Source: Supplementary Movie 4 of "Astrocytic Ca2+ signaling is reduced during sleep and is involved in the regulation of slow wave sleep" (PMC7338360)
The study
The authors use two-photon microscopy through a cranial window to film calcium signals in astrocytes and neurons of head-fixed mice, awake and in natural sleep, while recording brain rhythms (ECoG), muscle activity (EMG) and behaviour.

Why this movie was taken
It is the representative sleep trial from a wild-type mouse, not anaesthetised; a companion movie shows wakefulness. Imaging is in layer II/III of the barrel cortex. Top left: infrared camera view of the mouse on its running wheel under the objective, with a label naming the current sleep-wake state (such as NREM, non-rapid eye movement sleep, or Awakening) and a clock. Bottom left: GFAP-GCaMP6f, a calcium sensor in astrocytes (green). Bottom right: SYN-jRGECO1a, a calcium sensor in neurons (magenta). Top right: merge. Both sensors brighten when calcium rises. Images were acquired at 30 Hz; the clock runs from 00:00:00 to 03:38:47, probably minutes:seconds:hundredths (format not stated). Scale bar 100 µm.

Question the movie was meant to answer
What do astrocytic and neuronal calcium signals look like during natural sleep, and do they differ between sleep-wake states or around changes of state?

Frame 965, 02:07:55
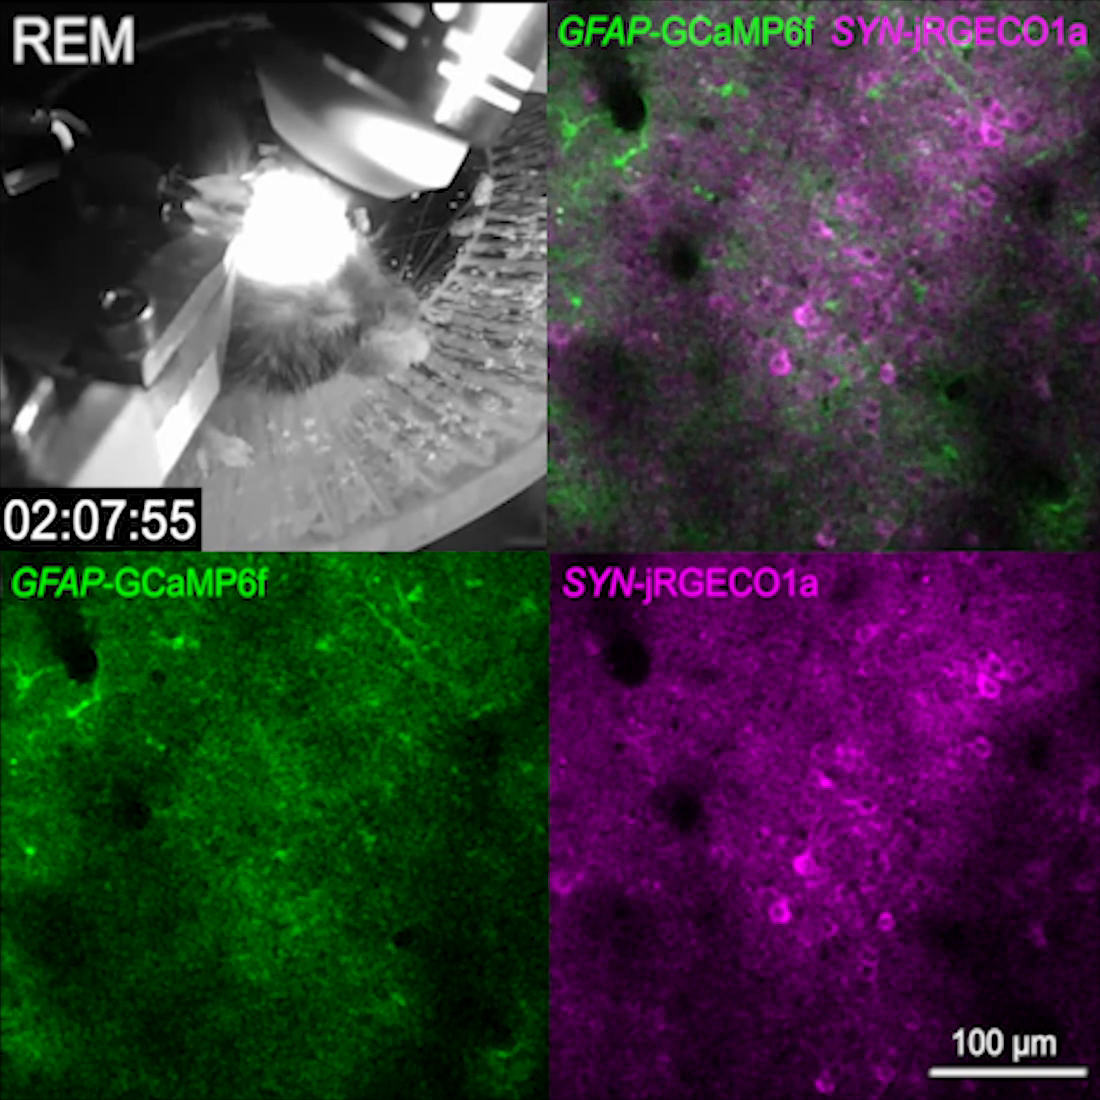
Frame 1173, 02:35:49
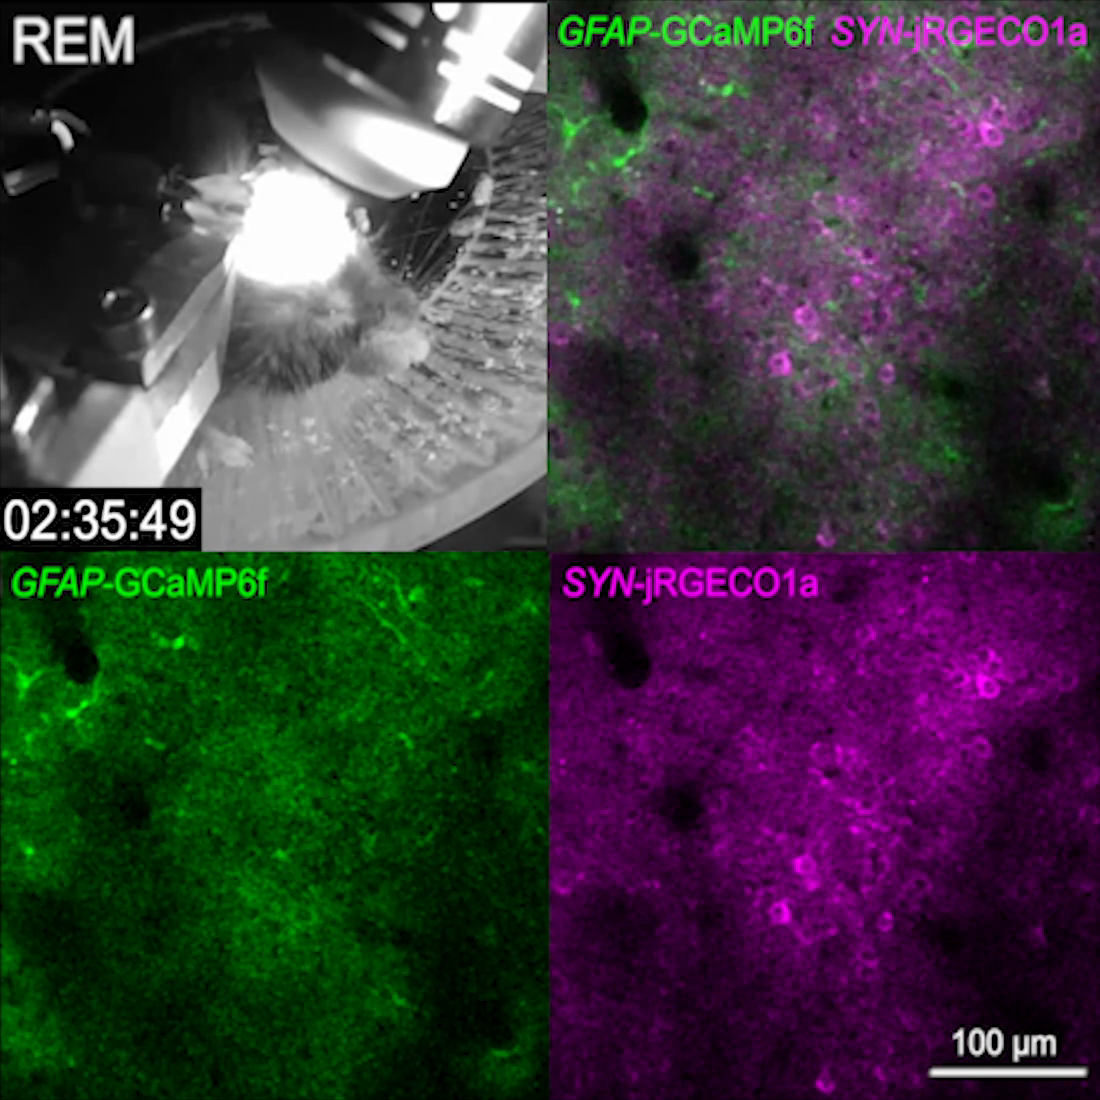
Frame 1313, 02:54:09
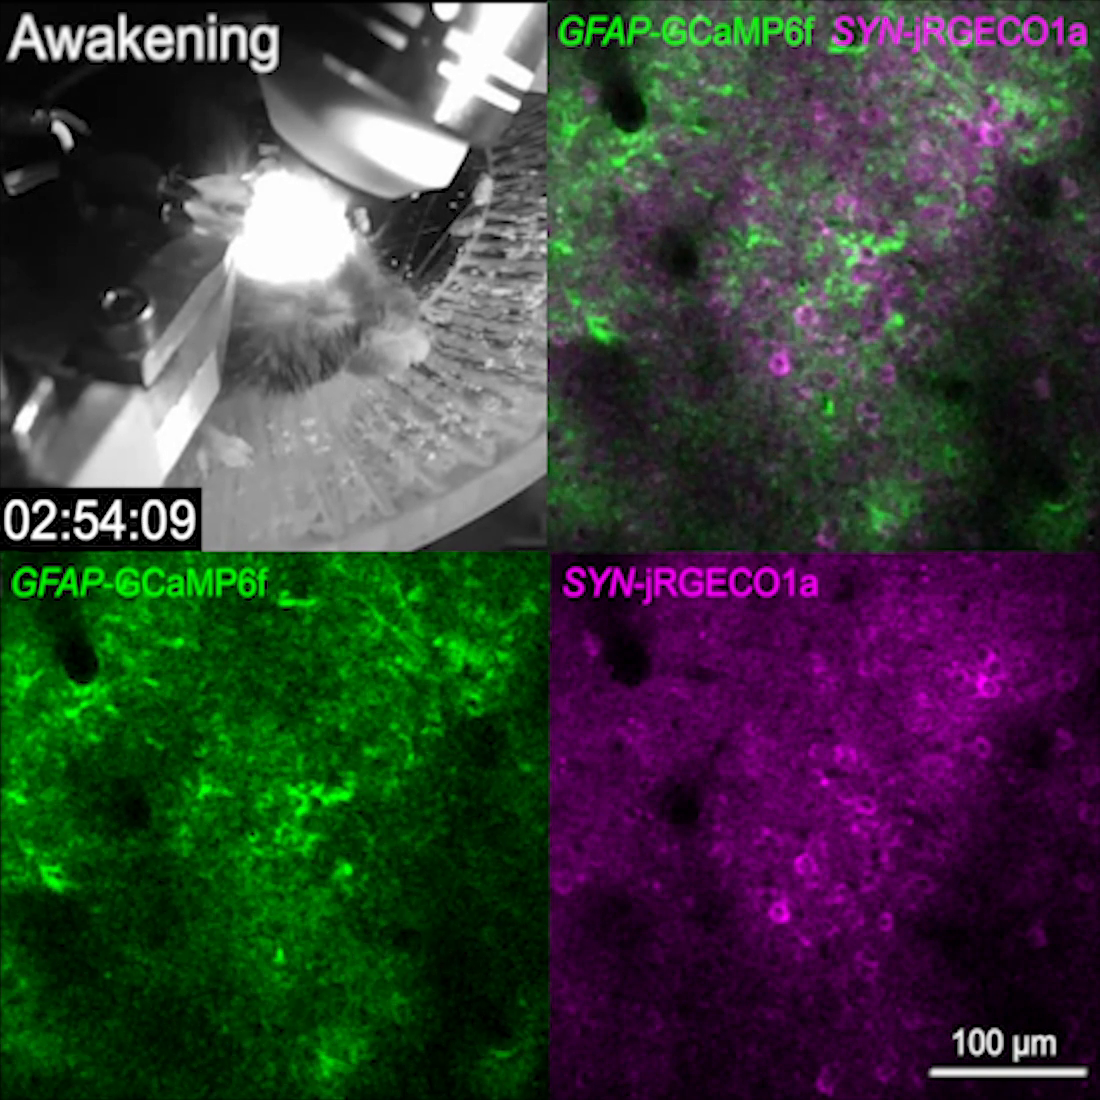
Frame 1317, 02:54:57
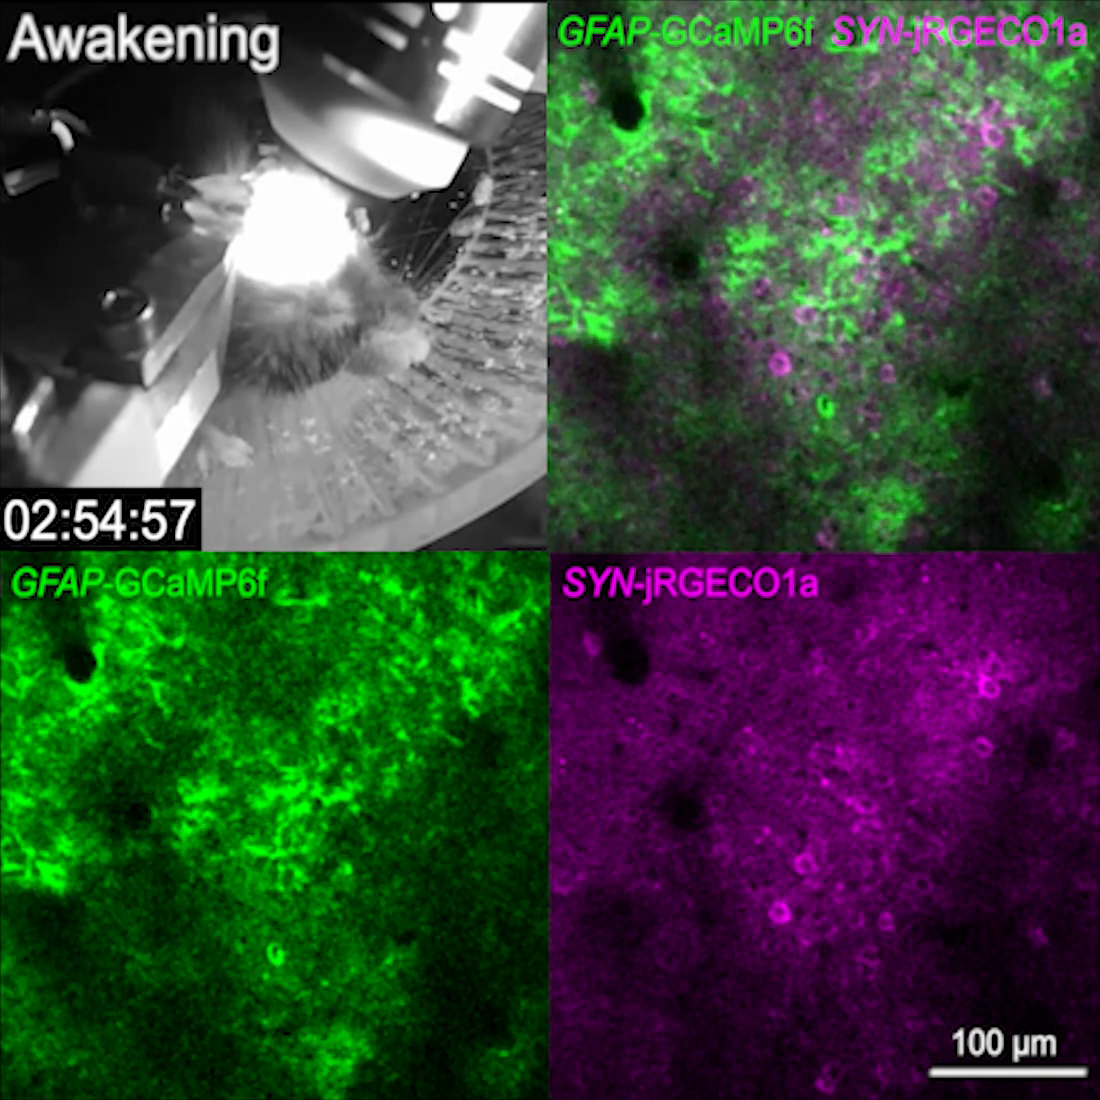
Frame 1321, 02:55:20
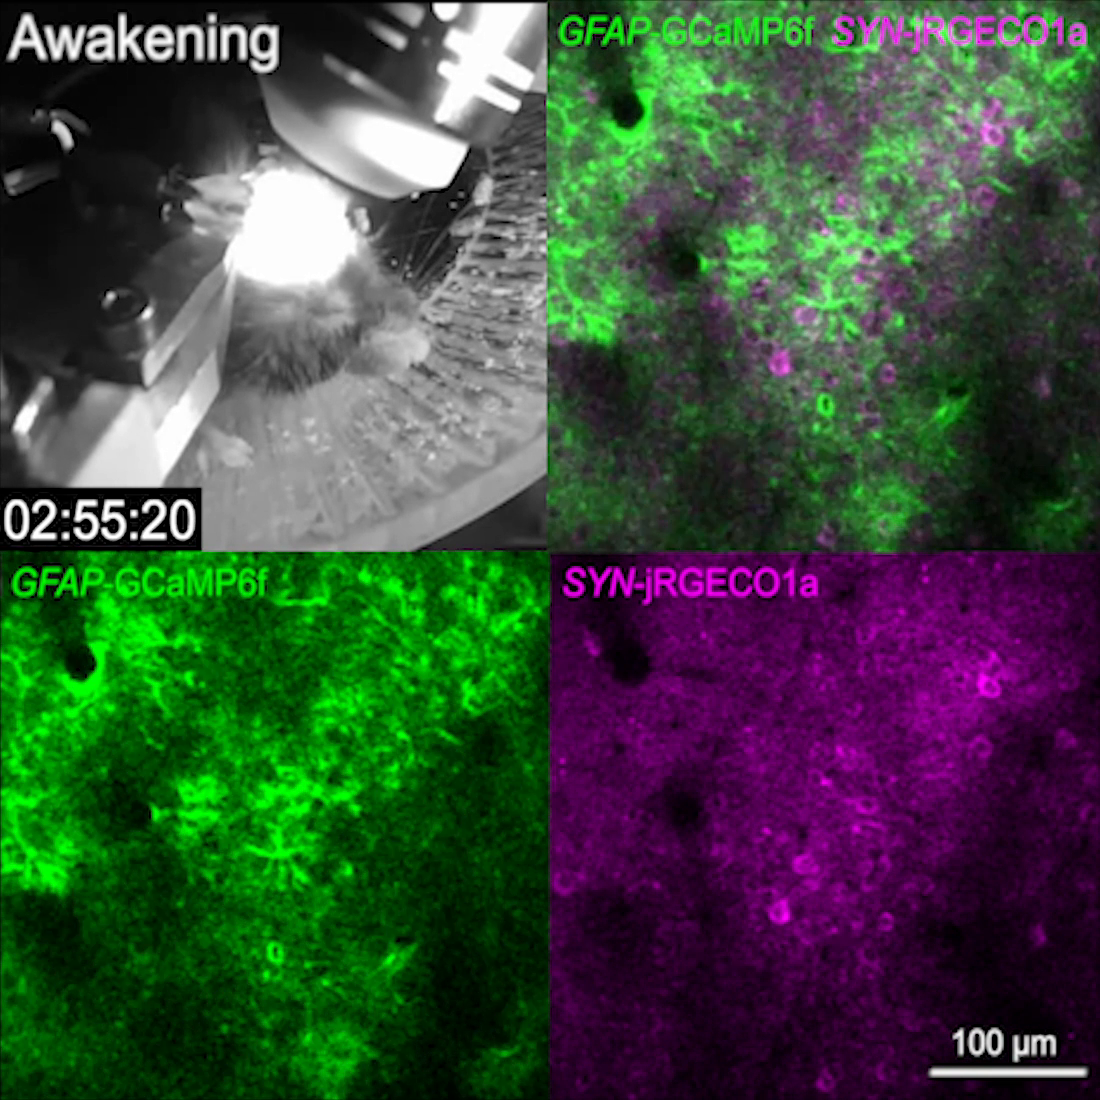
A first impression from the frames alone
A REM microdomain site becomes the hotspot that outlasts the waking wave by more than 20 seconds. Seen: the segment that flares at 01:58:45 in REM and the cluster still bright at 03:00:31, 03:01:43, 03:03:19, 03:13:40 and 03:20:03 occupy the same place in the close-ups, to within a few micrometres by eye. Around it the mesh returns to its sleep level by 03:03:19, while the notes put this site at about twice rest at that time, with a dip and recovery later. Inference: one compartment has unusual calcium handling (slow clearance, sustained entry or repeated release), and the wave may have pushed it into a long-lived active state.

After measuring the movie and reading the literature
One astrocyte spot outlasts the waking calcium wave
In one awakening of one mouse, a small patch of astrocyte process that had flashed once during REM sleep stayed bright for about 25 seconds after the calcium wave of waking had faded around it, then switched off nearly as quickly as after its first flash.

What cannot be settled comes first: this is one site in one awakening of one mouse. No second awakening, knockout or structural-marker movie was available, so recurrence and cause are untested. In the one other usable movie, awake, 0 spots stayed comparably active after a field-wide wave.

During REM sleep a segment of astrocyte process about 10-20 µm across lit up for about 7 s and went dark. Fifty-six seconds later the mouse woke and a calcium wave crossed the field. When the wave had gone, the same segment was still lit, for about another 25 s. The two events share 97% of the flare's area with image correlation 0.95 in a steady field. At clock 03:03:19 the site stood at 2.3 times rest while the median tile stood at 1.05. It dipped to 1.6 near 189 s, recovered above 2 and ended near 204 s; neurons showed nothing comparable. The reader's last frame shows a different spot: activity had stretched into beads and reappeared about 15 µm away.

The reader offered slow clearance, sustained entry or repeated release. Slow clearance alone fits badly: a slowly emptying spot cannot re-brighten, and the final fall from 75% to 25% took 1.26 s, against 1.01 s after the flare and 1.51 s for surrounding tissue after the wave. It was slightly slower than the first, and the decline at 183-189 s was gradual. Calcium was probably delivered again or continuously; the source is unknown. Movement on camera does not track the plateau.

Is the site unusual? Two other sites held for 25-27 s in undisturbed sleep, though under the strictest threshold only one sleep event passed 20 s and this plateau is the longest local event. A second spot also outlasted the wave but had started before it. Of 9 post-wave sites, 3 had been active in sleep, no more than chance allows (p = 0.19). That the wave pushed this compartment into a lasting state is therefore a coincidence of one.

The paper's opened figures plot events of tens of seconds in all states, some repeatedly active spots and the awakening as a field average, not this site. The nearest known work shows barrel-cortex astrocyte hotspots shared by rest and running and stable over days; in visual cortex evoked hotspots are often the spontaneous ones.

The likeliest account is a known kind of hotspot caught on both sides of an awakening. Only the sequence, REM flare, wave, regenerating plateau and shift to a neighbour, was not found in what I read.

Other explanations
1. Unusually slow calcium clearance at the site: about 5%. For: stays high after its neighbours; slow 183-189 s decline; final fall 25% slower than the REM one. Against: re-brightening, and a final fall no slower than the ring's.
2. The wave pushed this compartment into a lasting active state that would not otherwise occur: about 15%. For: no gap between wave and plateau; plateau far longer than the REM flare. Against: 2 other sites hold 25-27 s events in sleep without a wave; the other long post-wave site began before the wave; nothing comparable after the awake-movie wave. One awakening cannot separate cause from coincidence.
3. Two different overlapping processes at optical resolution: about 10%. For: depth unresolved, resampled pixels, an extended arm late on. Against: same shape, correlation 0.95.
4. Ongoing wake behaviour re-driving a sensitive spot: about 15%, compatible with the preferred account. Tested in a check: zero-lag correlation of site with whole-camera movement at 183-216 s is -0.17, inside the circular-shift range (-0.51 to 0.58); no lag from -6 to +6 s exceeds this range (largest -0.49). No support, but whole-camera motion is a crude whisking measure.
5. Motion, focus, bleed-through or display artefact: under 3%. Against: sub-pixel stability, neighbouring structures unchanged, no neuronal counterpart.
The percentages overlap because 4 can hold with the preferred account.

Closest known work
NEAREST: PMC8827655 (passages opened): barrel-cortex layer 2/3 astrocytes in behaving mice have localized calcium hotspots, similar in rest and running and stable over days. Same: region, subcellular hotspots shared across behavioural states. Differs: no sleep or awakening in what I read; mean event 1.1 s.
PMC4632942 (passages opened): evoked hotspots are often the spontaneous ones (maps correlated in 15 of 37 astrocytes) and clustering persists under tetrodotoxin. Differs: visual drive; hotspots mainly in somata and endfeet.
PMC5524333 (passages opened): an "area of persistently enhanced fluorescence" in an awake GCaMP6f astrocyte. Differs: not followed through a global wave.
PMC7338360 (source, opened): long events and low overlap; not this site.
PMC8216559 (review): candidate calcium sources only. PMC12204480: compartment durations; no match.
LEFT AS NEW: only the sequence REM flare, awakening wave, regenerating plateau, shift to a neighbouring segment, in 1 site.

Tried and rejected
Re-use of sleep sites as a rule: by pixels it looked strong (29 px overlap versus 4-5 expected, 0 of 1000 shifts), but nearly all came from this site and one other, and among responsive tiles 14.5 px are expected. By site, 3 of 9 had 4 s or more of earlier activity, p = 0.19. Not shown.
Site leading the wave: half-height within the first 15% of responding tiles; early, not unique.
Identical off-kinetics: not quite; unsmoothed the final fall is about 25% slower than the REM one.
Uniform fast off-kinetics across sites: not found. Other sites' falls ranged from 0.5 to 5.9 s, in single hand-picked windows.
Locking to movement: not found.
Durations up to 40 s in sleep from the low-threshold list: not used, because it merges neighbouring events.
Passing of activity to the neighbour: seen as successive frames and a kymograph; that one caused the other is untested, since there is a gap between the two spots.

